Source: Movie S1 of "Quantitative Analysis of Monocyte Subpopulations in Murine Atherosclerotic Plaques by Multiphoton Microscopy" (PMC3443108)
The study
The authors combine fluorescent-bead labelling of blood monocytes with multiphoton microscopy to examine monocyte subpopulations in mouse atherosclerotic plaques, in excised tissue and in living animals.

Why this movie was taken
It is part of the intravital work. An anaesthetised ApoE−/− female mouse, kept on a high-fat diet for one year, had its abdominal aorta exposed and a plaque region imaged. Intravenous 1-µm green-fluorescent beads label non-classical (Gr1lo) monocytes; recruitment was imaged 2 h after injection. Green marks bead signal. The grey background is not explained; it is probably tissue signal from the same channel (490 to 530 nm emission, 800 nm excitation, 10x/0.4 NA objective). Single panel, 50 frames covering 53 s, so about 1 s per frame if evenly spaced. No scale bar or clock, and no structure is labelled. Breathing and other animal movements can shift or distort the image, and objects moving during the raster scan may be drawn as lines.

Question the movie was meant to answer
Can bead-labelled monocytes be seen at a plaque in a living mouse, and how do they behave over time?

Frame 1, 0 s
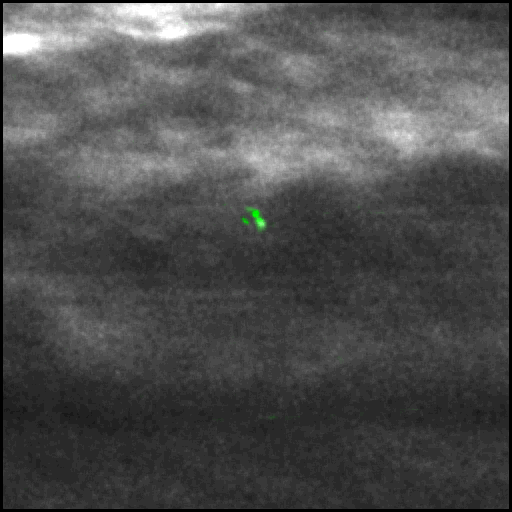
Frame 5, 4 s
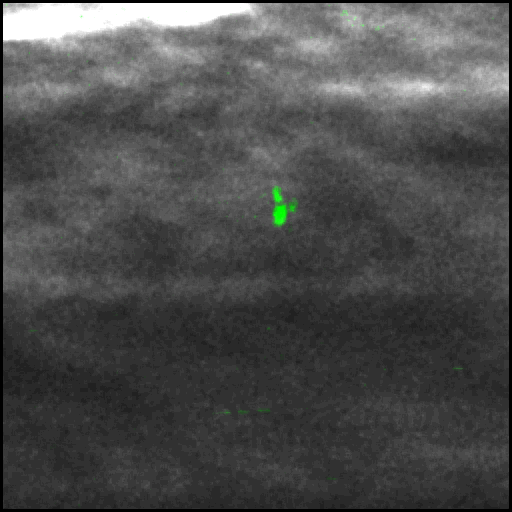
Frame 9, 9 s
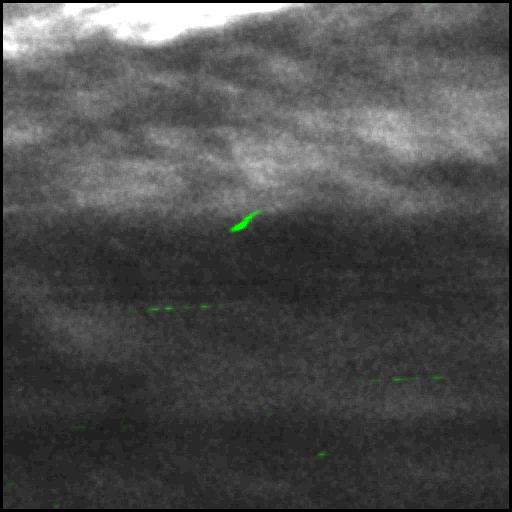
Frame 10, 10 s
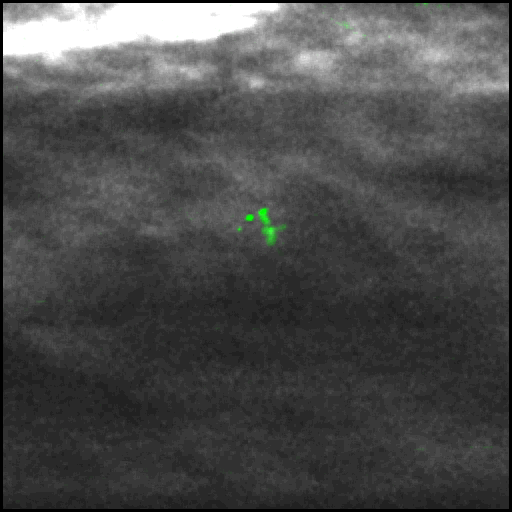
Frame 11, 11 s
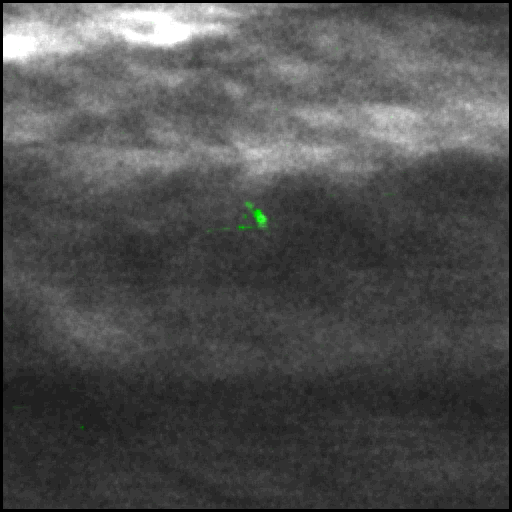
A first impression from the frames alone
The fast rhythm is metronome-like at roughly 2.5 cycles per second, more like a ventilator than a free pulse or breath. Seen: successive bright-to-dark steps within one scan are about 0.37 to 0.39 of the frame height apart, for example at 4, 27 and 32 s. If scanning fills most of the roughly 1.08 s frame, that is about 0.4 s per cycle, or about 150 per minute. In frames five apart the step returns to nearly the same height: just above six-tenths at 4 s, and only about a twentieth of the frame higher by 53 s. The slow excursions do not visibly reset this phase. Known: anaesthetised mouse heart rate is normally several hundred per minute, so a pulse this slow would be severe bradycardia. Spontaneous breathing can run near this rate but usually varies and resets after a deep breath. Inference: mechanical ventilation, or unusually regular breathing, moves the wall. If so, the wall movement says little about cardiac strain, and a true cardiac component should be sought at higher frequency inside each scan.

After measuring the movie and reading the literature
A steady 2.5-per-second wall motion, source unproven
In one living mouse with a diseased aorta, the vessel region moves about 148 times a minute with near-clockwork regularity, and five of five larger movements leave its timing unchanged; a slow heartbeat, a ventilator or unusually regular breathing could each drive it, and the movie cannot decide.

What drives this motion is untested: the paper has no ECG, airway or ventilator record, and my motion-based search for a faster pulse failed its positive control. What is seen is firmer.

The first reader's steps are real. One period of 198 scan rows, advancing 0.602 cycle per frame, fits 44 of 44 quiet frames, and a waveform learned on half of them explains about 80% of row-brightness variance in the rest. Contiguous scanning implies 516 lines per frame; at the paper's 488 lines per second, 50 frames last 52.9 s against the stated 53 s. The rate is 148 per minute.

One trap was removed. Methods describe 128x128 pixels at four frames per second, which could have turned this into an ordinary 590 per minute heartbeat. Bead dashes show no four-pixel grid, while simulated enlargements do strongly. This movie was not a 128-line scan.

The rhythm drifts about 0.1% over about 130 cycles. Five of five larger excursions, about 9 s apart, shift its phase by no more than 0.035 cycle. All five uncorrected shifts are small advances, and some steps inside excursions are displaced or missing, so complete independence is not shown. I first read the excursions as starting at random phases; a better measurement does not support that, nor does it show locking (R 0.44-0.61, p 0.15-0.40, n=5).

The non-reset speaks against ordinary breathing with sighs, which would be expected to disturb the following breaths (general knowledge). The waveform, a 60-80 ms movement and a slow return without plateau, resembles an arterial pulse but could be a ventilator stroke. In brightness, no independent 4-24 Hz rhythm exceeds about 9% of the main one. In position, a pulse of 16% would have been missed. The absent fast pulse therefore favours a slow heartbeat only modestly. That account also needs a heart rate far below the more than 450 per minute reported under isoflurane. A ventilator fits the number but is not mentioned in the text searched. I give slow heartbeat 40%, ventilator 30%, spontaneous breathing 25%.

Fig 6 and Fig S1 were viewed; neither reports a rhythm, and the legend mentions respiratory motion only. PMC4428079, opened, already describes cardiac and ventilator motion within scanned frames. What remains is a measured rhythm in one movie of one animal, and a caution that its source should not be assigned without physiological records.

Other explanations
(1) Mechanical ventilator near 150/min, about 30%. FOR: usual mouse setting (general knowledge), stable period, no reset in 5 of 5. AGAINST: no ventilation found in the text searched, though omission is not proof; excursions would be spontaneous breaths; no pulse seen, subject to the weak motion limit. (2) Spontaneous breathing at 148/min with deep sighs, about 25%. FOR: the legend names respiration; excursion start phase is compatible with clustering (R 0.44-0.61, n=5, not significant). AGAINST: no reset in 5 of 5, no end-expiratory plateau, rate above the 75-97/min reported under isoflurane. (3) Normal heartbeat near 590/min in a 128-line scan, under 2%: rejected by the grid test with positive control and by the 53 s duration. (4) Scanner, stage, codec or repeated frames, about 3%: minimum adjacent-frame difference 15.8 grey levels, so no duplicates; 0.6024 is close to but not 0.600 cycle/frame.

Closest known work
Nearest: PMC4428079 (opened in part), review of cardiac and ventilator motion within laser-scanned frames, separated using ECG and ventilator pressure. Same effect; there the rhythms are recorded, here inferred from scan lines. Left as new: only the rate, regularity and non-reset in this one movie, and its scan-setting mismatch. PMC7187339 (opened in part): raster intraframe artefacts and gating, including carotid imaging. PMC3543396 (opened in part): filtering of motion frames. PMC6201912 (search abstract only): strip-based intraframe correction in retina. PMC4858227 and PMC10911610 (opened in part): isoflurane heart and breathing rates used as reference.

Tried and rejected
128-line raster: rejected. Scattered excursion phases: withdrawn after re-measurement (a check against). Displacement search for a faster pulse: failed its positive control, no conclusion. Breath-linked phase modulation: p = 0.058, n=5, not claimed. Streak speed against fast phase: nine streaks, no conclusion. Local variance modulo 4: uninformative because the codec leaves 2- and 4-pixel blocks. Eight literature searches returned motion-correction, physiology and unrelated papers, no analysis of this rhythm.

